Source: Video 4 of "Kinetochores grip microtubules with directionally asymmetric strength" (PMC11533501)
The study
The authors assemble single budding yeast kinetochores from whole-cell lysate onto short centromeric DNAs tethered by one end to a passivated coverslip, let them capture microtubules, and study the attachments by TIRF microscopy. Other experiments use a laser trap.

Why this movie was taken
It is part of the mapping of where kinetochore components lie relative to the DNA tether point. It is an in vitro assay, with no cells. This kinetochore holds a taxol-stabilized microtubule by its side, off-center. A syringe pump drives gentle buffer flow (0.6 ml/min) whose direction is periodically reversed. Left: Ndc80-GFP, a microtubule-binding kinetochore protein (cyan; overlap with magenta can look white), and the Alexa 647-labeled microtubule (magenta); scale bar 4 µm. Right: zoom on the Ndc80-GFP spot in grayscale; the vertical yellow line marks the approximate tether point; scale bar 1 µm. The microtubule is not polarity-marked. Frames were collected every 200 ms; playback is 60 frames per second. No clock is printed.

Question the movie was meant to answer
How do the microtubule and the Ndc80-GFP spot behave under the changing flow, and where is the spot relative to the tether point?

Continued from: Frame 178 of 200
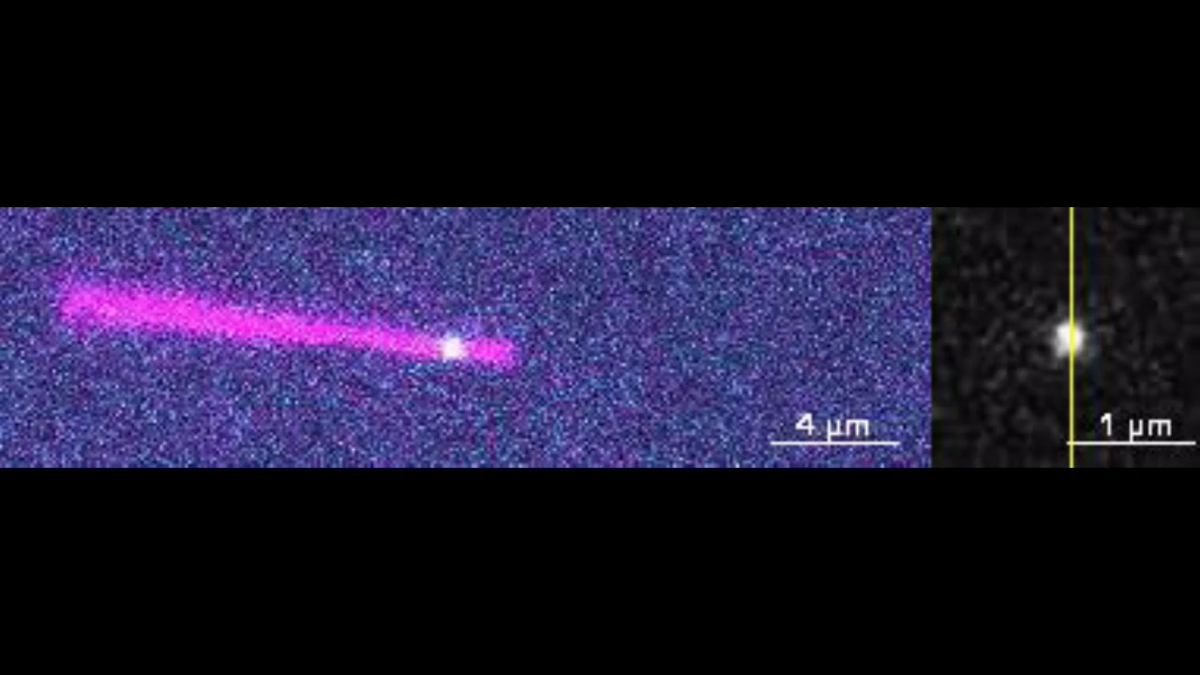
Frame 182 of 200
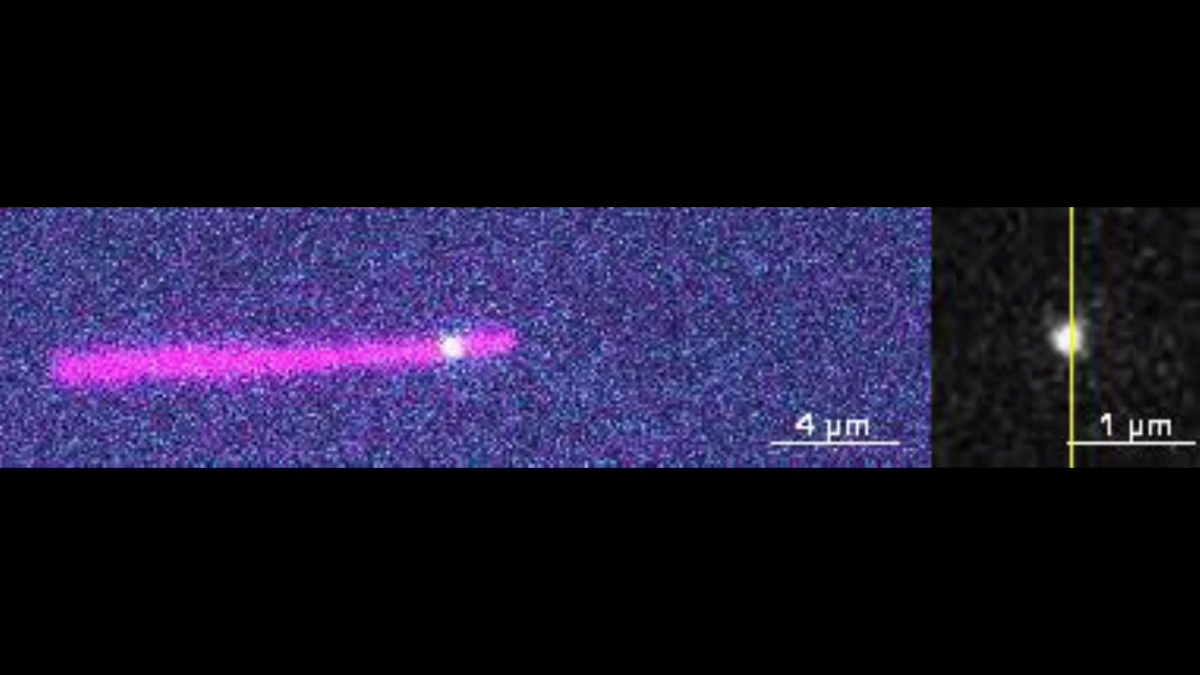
The kinetochore has let the microtubule finish its fifth flip and settle downstream, with its side attachment intact. The long arm's tilt fell from about 7° to 2° in the first 0.2 s, then passed through horizontal in smaller steps to about 3° on the other side. This looks more like drag turning the arm toward a slightly oblique flow direction than an overshoot or a single thermal kick, although thermal motion could still account for the last few degrees.

The outer 1-2 µm dimmed and spread for one frame, came back, and dimmed more weakly once more before sharpening. The free end was probably still moving in and out of the TIRF field. The short arm tips more steeply, near 7°, so the lattice is again slightly bent about the grip.

Arms of about 12.5 and 2 µm show no detectable sliding. Ndc80-GFP stays some 20-40 nm downstream of the tether mark without a trend, so final alignment did not measurably change the extension of the DNA and linkers.

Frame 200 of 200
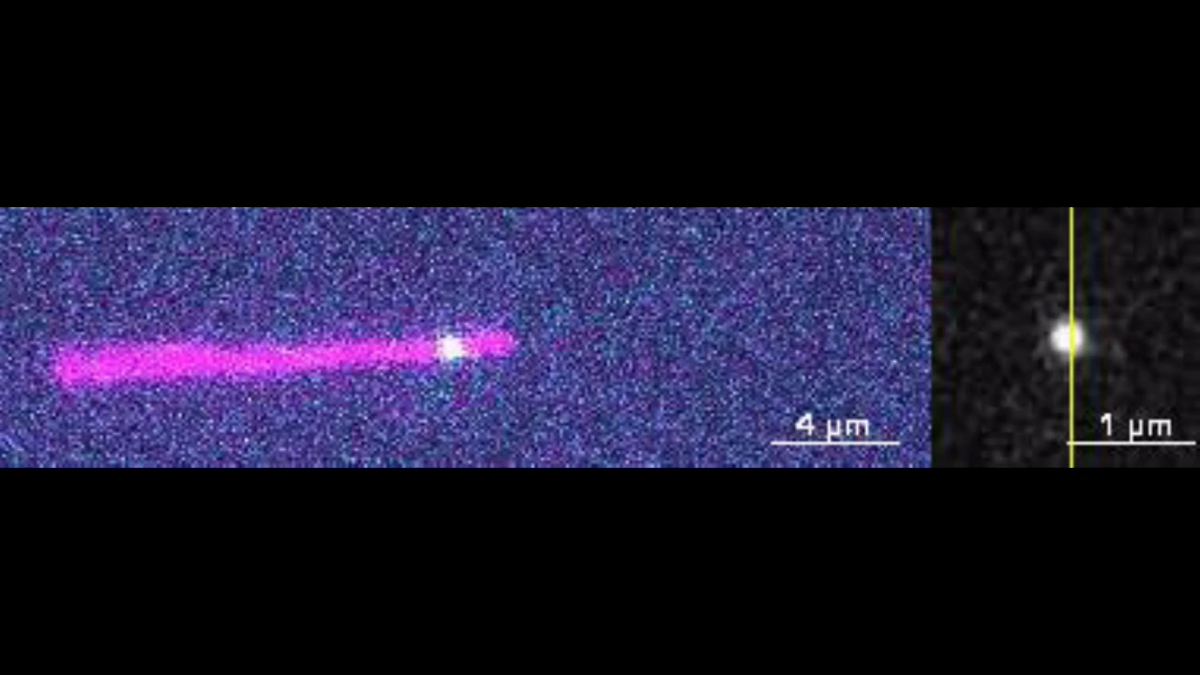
The kinetochore keeps bearing a steady pull through these last 3.6 s, holding its microtubule by the same off-center site. In the sampled moments the long arm wavers between about 1° and 4°, always on the side it had just reached. This supports the earlier reading that drag was turning it toward a slightly oblique flow direction, with thermal motion adding the scatter. The arm stays lit to its tip, with no growing tilt to suggest another reversal.

Arms of about 12.4 and 2 µm match those at the start, so five flips have caused no detectable sliding. Ndc80-GFP remains some 20-40 nm downstream of the tether mark. It took the downstream side after every reversal, as expected if flexible DNA and linker proteins separate Ndc80 from the anchor and realign with load. In cells, side attachments typically precede end-on ones; this one apparently combines a firm grip with free swiveling. The spot alone cannot divide the offset between DNA and protein.

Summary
A single yeast kinetochore, anchored through one end of its centromeric DNA, held a taxol-stabilized microtubule by its side for about 40 s. Its grip lay about 2 µm from one end, leaving a long arm of 12-13 µm. Drag on that arm probably dominated, so it trailed downstream.

Five apparent flow reversals flipped the microtubule, near 4, 12.4, 19, 28 and 34.5 s. Each time, the kinetochore let the lattice swivel and kept its site. The fourth flip (27-29 s) was followed through its arc: the arm turned fastest near broadside and slowed as it aligned, and the whole swing fits a viscous lever on a free pivot with one rate of about 2.8 per second. In other flips the outer arm dimmed, probably because it left the TIRF field, and most of the turn took a single 0.2 s interval. Between flips the arm scattered by about 1-2° around a line tilted 2-3° from horizontal, nearly the same line in both directions, so this is probably the flow axis. Occasional tilts of 8-9° exceed that scatter and probably reflect uneven flow.

Ndc80-GFP crossed the tether mark with each reversal and then stayed downstream without progressive stretch, as expected if flexible DNA and linker proteins realign with load.

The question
The movie answers this clearly for direction and partly for distance. The microtubule pivots about the Ndc80-GFP spot without detectable sliding: the short arm averages 1.9-2.0 µm in every interval. Ndc80-GFP lies downstream of the tether point in both flow directions: to one side in frames 1, 68-93 and 146-149, and to the other in frames 59, 96-125 and 200. Frames 140-146 show the swing and crossing. By the scale bar of the zoomed view, the offsets are about 23-25 nm one way and 30-33 nm the other, a total crossing of about 56 nm. By the bar of the wider view, the same crossing is about 110 nm. The two bars therefore disagree about twofold here. They agree in the companion movie of a tip-bound kinetochore, which suggests that the zoom bar is the faulty one and that the offset is nearer 50 nm. In published work with this assay, Ndc80-GFP in tip-bound kinetochores lay on average 37 nm from the tether, and the dye on the DNA 16 nm [PMC12833015]. The tether mark is approximate, so half the crossing is safer than either offset. Flow is inferred, and this is one kinetochore.

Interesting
1. Free swiveling without slip. The lattice turned through large angles without sliding, so rotation may occur in the DNA or linkers while several Ndc80 complexes hold on. The drag is probably only about a piconewton or less, so the grip was not tested hard. I am confident of the swiveling, unsure where it occurs. Anchoring the DNA at both ends, or stiffening linkers, would test this.

2. Ndc80 circles the tether with the arm. In the fourth flip (frames 139-143) the spot moved sideways toward the broadside arm by about as much as it normally lies downstream, then came back into line. The linkage may stay pulled along the arm throughout, or Ndc80-GFP may keep a fixed orientation on the lattice. Confidence is moderate that it moved, low about why. Two-color tracking of DNA and Ndc80 would help.

3. Small recoil before flips. Ndc80-GFP drew back some 10-13 nm by the zoom bar in the last 0.4 s before the first, second, fourth and fifth flips (frames 19-20, 61-62, 135-136, 171-172), but not measurably before the third. No pair of frames in steady flow moved back as far. The linkage may relax elastically as drag falls. Confidence is moderate. Synchronized flow recording and varied DNA lengths would test this and separate DNA from protein extension.

4. Bending near the grip. The short arm often lay steeper than the long one, especially during flips (frames 63, 96, 136). Drag probably bends the lattice, but local curvature imposed by the kinetochore, or tilt and blur, is possible. Confidence is low. Shorter exposures and comparison with microtubules held by a simple biotin link would help.

